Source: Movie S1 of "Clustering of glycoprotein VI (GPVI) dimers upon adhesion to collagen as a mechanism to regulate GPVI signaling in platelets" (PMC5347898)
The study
The authors use several kinds of microscopy to examine how dimers of the collagen receptor glycoprotein VI (GPVI) are arranged on human platelets that meet collagen-type surfaces.

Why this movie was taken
It is the basic live description. Washed human platelets, with no inhibitor, were labelled with Alexa Fluor 488-conjugated 204-11 Fab, which binds GPVI dimers (shown in greyscale, brighter means more label). They settled on coated glass at 37 °C and were filmed by TIRF microscopy, which shows only the membrane close to the glass. Four panels: Horm (fibrous type I collagen, top left), CRP (cross-linked collagen-related peptide, top right), Col III (non-fibrous collagen III, bottom left), III-30 (collagen III peptide, bottom right). CRP and III-30 bind GPVI only; the two collagens also bind integrin α2β1. Fibres are not labelled. Frames are 5 s apart; clock min:s, 00:00 to 05:55. Scale bar probably 2 µm, as in Fig. 1.

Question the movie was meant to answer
How is the GPVI dimer label distributed on the platelet surface over time on each substrate, and does this differ between substrates?

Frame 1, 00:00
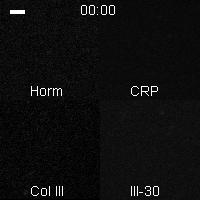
Platelets patrol the blood as small discs and stop where a damaged vessel wall exposes collagen. GPVI, carried on the platelet surface with the signalling partner FcRγ, is their main activating collagen receptor. Other work shows that its dimeric form binds collagen with high affinity, and that ligand engagement sets off Src-family kinases, Syk and PLCγ2, leading to calcium release, actin-driven spreading and integrin activation. Integrin α2β1 adds adhesion on the two collagens, whereas CRP and III-30 leave GPVI to act without it. Comparing the four surfaces therefore asks whether ligand form, fibrous or not, and a second collagen receptor influence where GPVI dimers gather in the adherent membrane. The Fab follows dimers specifically, so a local rise in signal could mean dimers moving in, new dimers forming, or simply membrane coming closer to the glass.

At this moment no platelet has visibly made contact: all four fields hold only faint, structureless background, with no cell outline or discrete spot of dimer label. Platelets are probably still sinking through the medium, beyond the roughly 100–200 nm that TIRF illuminates. The darkness thus says nothing about whether they already carry dimers, and the Horm fibres, being unlabelled, cannot be seen either.

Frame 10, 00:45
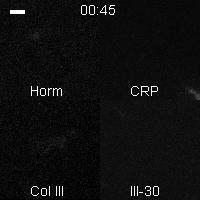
Platelets are making their first contacts with the coatings. On CRP, a platelet at the edge of the field has brought dimer-labelled membrane to the glass by 00:10, and that patch stays in place with little growth. Because CRP offers no α2β1 site, GPVI is probably what holds it. On Col III, a dimmer contact appears earlier, by 00:05, already slightly elongated at about 3 µm, and lengthens to about 4.5 µm by 00:45 without brightening, as if more of the underside is settling loosely. On Horm, a small spot emerges only at the end, probably a first touch. III-30 shows no convincing contact.

These differences in timing probably reflect when each platelet happened to land, not ligand potency. Brightness cannot be compared between CRP and Col III, because the panels appear to be displayed on different scales; within either contact, closer membrane and more dimers would look alike. No distinct clustering is evident.

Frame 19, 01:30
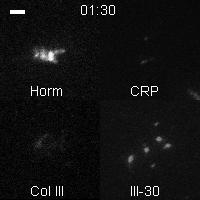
Platelets now commit to adhesion on Horm and III-30, and their dimer label is already uneven. On Horm, the touch at 00:45 was transient, gone by 00:50. A new contact nearby condenses at 01:05 into a focus that is bright by 01:10 and holds its place while dimmer membrane settles beside it, an arm extends by 01:20, and further bright clumps appear by 01:30. Such contrast within one contact suggests that dimers are captured where the ligand is dense, probably along a fibre, although the arm could be a filopodium and closer membrane would also brighten.

On III-30, a spot first seen at 01:00 persists and is joined by others, six in all by 01:30. Each is smaller than a platelet, so they are probably separate footholds, perhaps filopodial tips, of one or two cells. On collagen IV, platelets likewise probe first with filopodia before spreading by lamellipodia (PMC7281675). New small contacts appear on CRP from about 01:20. The Col III platelet brings more membrane down at about 01:20 and draws a faint arc along one margin, but it stays dim despite its earlier contact, so time since landing alone does not explain the concentrated label elsewhere.

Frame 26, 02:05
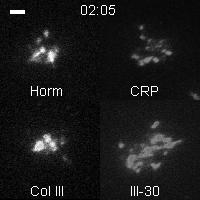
The platelets are turning isolated footholds into broad adhesions, probably as GPVI signalling drives actin-based spreading. On III-30, the spots seen at 01:30 enlarge in place and merge into bands by 02:05, supporting the idea that they were footholds of one or two cells. On CRP, contacts first mark out a rough perimeter, then smaller ones appear inside it, as if the edges anchor before the underside settles. Since neither peptide binds α2β1, this spreading does not require its engagement by the coating.

On Horm, two bright bars persist from about 01:40 while dimmer membrane and new outlying spots appear around them. One bar lies exactly where the first focus formed at 01:05–01:10, so dimers have stayed concentrated at the original foothold, as capture along an unseen fibre would predict. The earlier arm did not persist, which favours a filopodium, though a briefly gripped fibre is possible.

The Col III platelet stays faint until 01:40, then forms a bright focus by 01:45, its peak label about tripling in 5 s, and several patches by 02:05. Its earlier diffuse label was thus probably a loose, early contact, not a lasting difference in dimer distribution. Closer membrane could contribute to this jump alongside dimer recruitment or formation.

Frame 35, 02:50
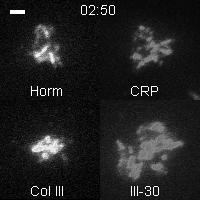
The platelets are now filling the gaps between footholds, probably as Rac- and Arp2/3-driven actin sheets press membrane onto the coating; platelets lacking either fail to form lamellipodia (PMC10886774). On III-30, bands thicken and fuse from 02:20, one outlying spot beside the cell is absorbed by about 02:40 while another stays separate, and the upper foothold broadens into a patch by 02:50. This supports most of them being anchors of one spreading contact, though two cells remain possible. The CRP platelet nearly doubles its labelled area, and its envelope widens by about a third; its patches join into a branched network with unlabelled gaps, where membrane has probably not yet settled. On Col III, the separate foci merge by 02:30 into a compact mass that then widens.

The Horm platelet spreads differently: a dim, looped margin forms above the bars while the bars stay brightest, keeping their general place. Dimers thus remain concentrated within a growing contact, as fibre capture would predict. The joined areas on III-30 look uniform, but more than a quarter of that label is at the display limit, as is about a fifth on CRP and Col III, so finer clusters there could be hidden.

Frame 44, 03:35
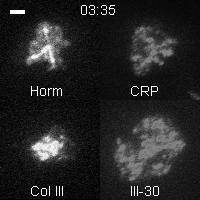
The Horm platelet now spreads a thin sheet over the surface while keeping its GPVI dimers concentrated along lines. The two bars meet at an apex by about 03:00 to form an inverted V. Its left limb is blurred at 03:20, then straightens and extends outward by 03:35, while a shorter streak persists in the upper sheet. Dimmer membrane fills the former loop and pushes out sideways. Because this settled sheet stays dimmer than the V, closeness to the glass alone explains the lines less well. Dimer capture along fibres fits better, although membrane folded around a fibre would also brighten, and the platelet may be tugging the fibre.

On CRP and III-30, faint label enters the gaps and the outlines round out, as advancing lamellipodia would produce. Both contacts remain patchy without long lines. The Col III platelet keeps its compact bright mass, now with a faint fringe, probably newly settling membrane with fewer captured dimers; much of the mass is at the display limit, so its interior may be less uniform than it looks.

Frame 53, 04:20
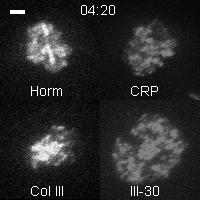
The platelets are now extending their undersides while the pattern of dimers within them keeps being remodelled. On Horm, rounded lobes swell from the margin at 03:40 and merge into a near-round sheet by 04:00, as lamellipodial spreading would produce. The sheet also grows around the V, so the lines become internal features. The upper streak holds its place throughout. The right limb separates from the apex and shortens at 03:55–04:05, then recovers in the same place. The left limb comes and goes: it dims by 04:05, its outer end is sharp again at 04:10, and it is blurred at 04:20. Such flicker along fixed paths suggests membrane repeatedly meeting and leaving unseen fibres, although a fold or edge under changing tension, or dimers dispersing and regathering, could look similar.

The Col III platelet breaks its compact mass into patches as its fringe gains small foci, probably new contacts. CRP keeps its main patches while faint membrane rounds its outline. On III-30, the outline grows by only about a tenth; the central band narrows to a patch in the 04:20 frame, too brief a change to call redistribution.

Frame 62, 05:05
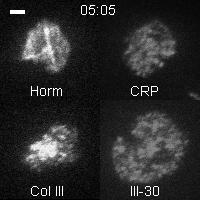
The Horm platelet now organises its GPVI dimers into longer, more continuous lines while the membrane around them becomes smoother in outline. Its lumpy lobes even out by 04:35, as a lamellipodium would when it flattens. The upper streak and right limb, separate until 04:40, join by 05:00–05:05 into one line crossing the contact. Probably the membrane has settled along the unlabelled stretch of a single fibre, letting dimers engage it there. The left arm is sharp again at 04:25, blurs at 04:30, and from 04:50 runs from near this line to a pointed corner. A fibre gripped intermittently would do this, although a taut cell edge pinned at the corner could look similar.

The CRP and III-30 platelets keep nearly the same outlines, but their coarse patches give way to a finer mottle, and the central III-30 patch fades. Dimers may be redistributing as more membrane settles, but less label now reaches the display limit, so some of the finer pattern may simply be uncovered. The III-30 contact covers about 70 µm², nearly twice the others, and keeps a cleft, so two adjoining cells remain possible. The Col III platelet widens its speckled fringe around a persistent bright mass, without forming long lines.

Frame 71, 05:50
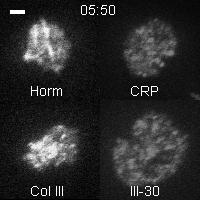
The platelets have largely stopped gaining area and are now rearranging dimers within established contacts. On Horm, both halves of the central line keep their course although the margin bulges and withdraws around them; the stretch joining them dims at 05:25 and 05:40 and refills within 5 s each time. The halves are probably held by a fixed fibre, with looser contact between. The left arm is lost at 05:20–05:25, returns sharply at 05:35–05:40, then shrinks towards its corner. Its return along the same path favours a fibre that membrane repeatedly grips and releases, though a tensed edge or fold remains possible. A second streak beside the upper line at 05:50 could be another fibre or a passing fold.

The Col III mass opens into patches at 05:35 around a dense core, while foci brighten towards its edges. CRP and III-30 keep their outlines and a shifting mottle. III-30 label falls by about a tenth in this interval while the others hold or rise, through bleaching no longer offset by new contact, dimer loss or lifting membrane. In these single examples, lasting lines appear only on fibrous collagen, implying that ligand arrangement shapes dimer distribution, whereas α2β1 binding alone, also available on Col III, does not produce lines. In flowing blood, GPVI likewise lines up along visible collagen I fibres, and blocking α2β1 does not disturb it (PMC9804350).

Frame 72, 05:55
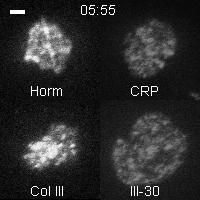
The Horm platelet ends the movie with its dimers still concentrated along the central line, while label elsewhere in the contact keeps shifting within seconds. That line now looks beaded, with a weaker middle, but holds its course: its lower half lies within about 0.3 µm of where the first focus formed at 01:05, and its upper half where a spot appeared by 02:00, as dimers held along a fixed fibre probably would. The second streak has already broken up into mottle, which favours a passing fold or brief close apposition. The left arm survives only as a short bright bar at its corner, lying along the cell edge, which keeps a tensed, anchored margin as likely as a fibre.

The Col III platelet keeps a dense bright region with separate foci toward one edge. CRP and III-30 platelets hold their outlines and mottle; III-30 shows faint oblique streaks, but they are no more aligned than in earlier frames and do not form a sustained line. Dimers thus gather on every surface, but only fibrous collagen sustains a long line here, in one platelet whose fibre remains inferred.

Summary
Platelets use GPVI dimers to recognise collagen. In other work, ligand engagement signals through FcRγ, Syk and PLCγ2 to drive actin-based spreading. Here, no platelet had reached the glass at 00:00. First contacts appeared from 00:05, with different landing times. By 01:30 the III-30 contact was six separate footholds and the Horm contact already held bright foci, while Col III membrane stayed dim until 01:40. Footholds then enlarged and merged (02:05–02:50), probably as lamellipodia pressed membrane onto the coating.

On Horm, dimer label formed an inverted V by 03:35 within a dimmer sheet. By 05:05 it followed a line crossing the cell, beaded but still traceable at 05:55, probably along an unseen fibre. The halves of this line kept their places, the lower one since the first focus at 01:05, while their junction and the side lines came and went. Col III kept a dense, changing bright region with outlying foci. CRP and III-30 platelets filled in to broad, mottled contacts. Both spread on coatings without α2β1 sites, so coating-bound α2β1 is not required. After about 05:05 area changed little while label kept rearranging.

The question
Partly answered. Dimer label is uneven on all four substrates, and its pattern differs. On Horm it concentrates along lines (03:35, 05:05), one of which lasts to 05:55. On Col III it gathers in a compact mass that later becomes patchier (03:35–05:55). On CRP and III-30 it forms patches and mottle across the contact, without sustained lines. Ligand arrangement probably guides the pattern; in flowing blood, GPVI lines up along visible collagen I fibres even when α2β1 is blocked (PMC9804350). However, essentially one contact is shown per surface, and the III-30 contact, nearly twice the size of the others at about 70 µm², may be two cells. Fibres and total membrane are unlabelled. Display scales appear to differ between panels, and up to a quarter or so of the label on CRP, III-30 and Col III is at the display limit, so brightness cannot be compared across surfaces and finer clusters may be hidden. TIRF cannot separate dimer enrichment from closer membrane or resolve nanoscale clusters.

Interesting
First, the first bright Horm focus (01:05–01:10) marks the place where a dimer line still lies nearly five minutes later, within about 0.3 µm, while the left arm flickers from 03:35, disappears at 05:20–05:25 and returns at 05:35–05:40. The platelet may hold one fibre firmly and repeatedly grip and release another, or tense its edge. I am confident of the persistence and recurrence, but not of the cause. Labelled fibres, a membrane dye and blebbistatin would test this.

Second, III-30 and CRP platelets anchor at separate points before filling the gaps (01:30–03:35). Filopodial tips may sample ligand first, as reported for platelets on collagen IV (PMC7281675). I am fairly sure of the sequence, less so that III-30 shows one cell. Imaging LifeAct in megakaryocyte-derived platelets, or inhibiting Arp2/3, would test it.

Third, Col III membrane stays dim for about 95 seconds after its first contact, gaining only area and a faint arc, then a focus about triples in brightness within 5 seconds (01:40–01:45) and nears the display limit 5 seconds later. A threshold in GPVI signalling might pull membrane down or gather dimers, but late settling is equally plausible. With one cell, my confidence is low. Simultaneous calcium and membrane imaging, with Syk inhibition or α2β1 blockade, would help.

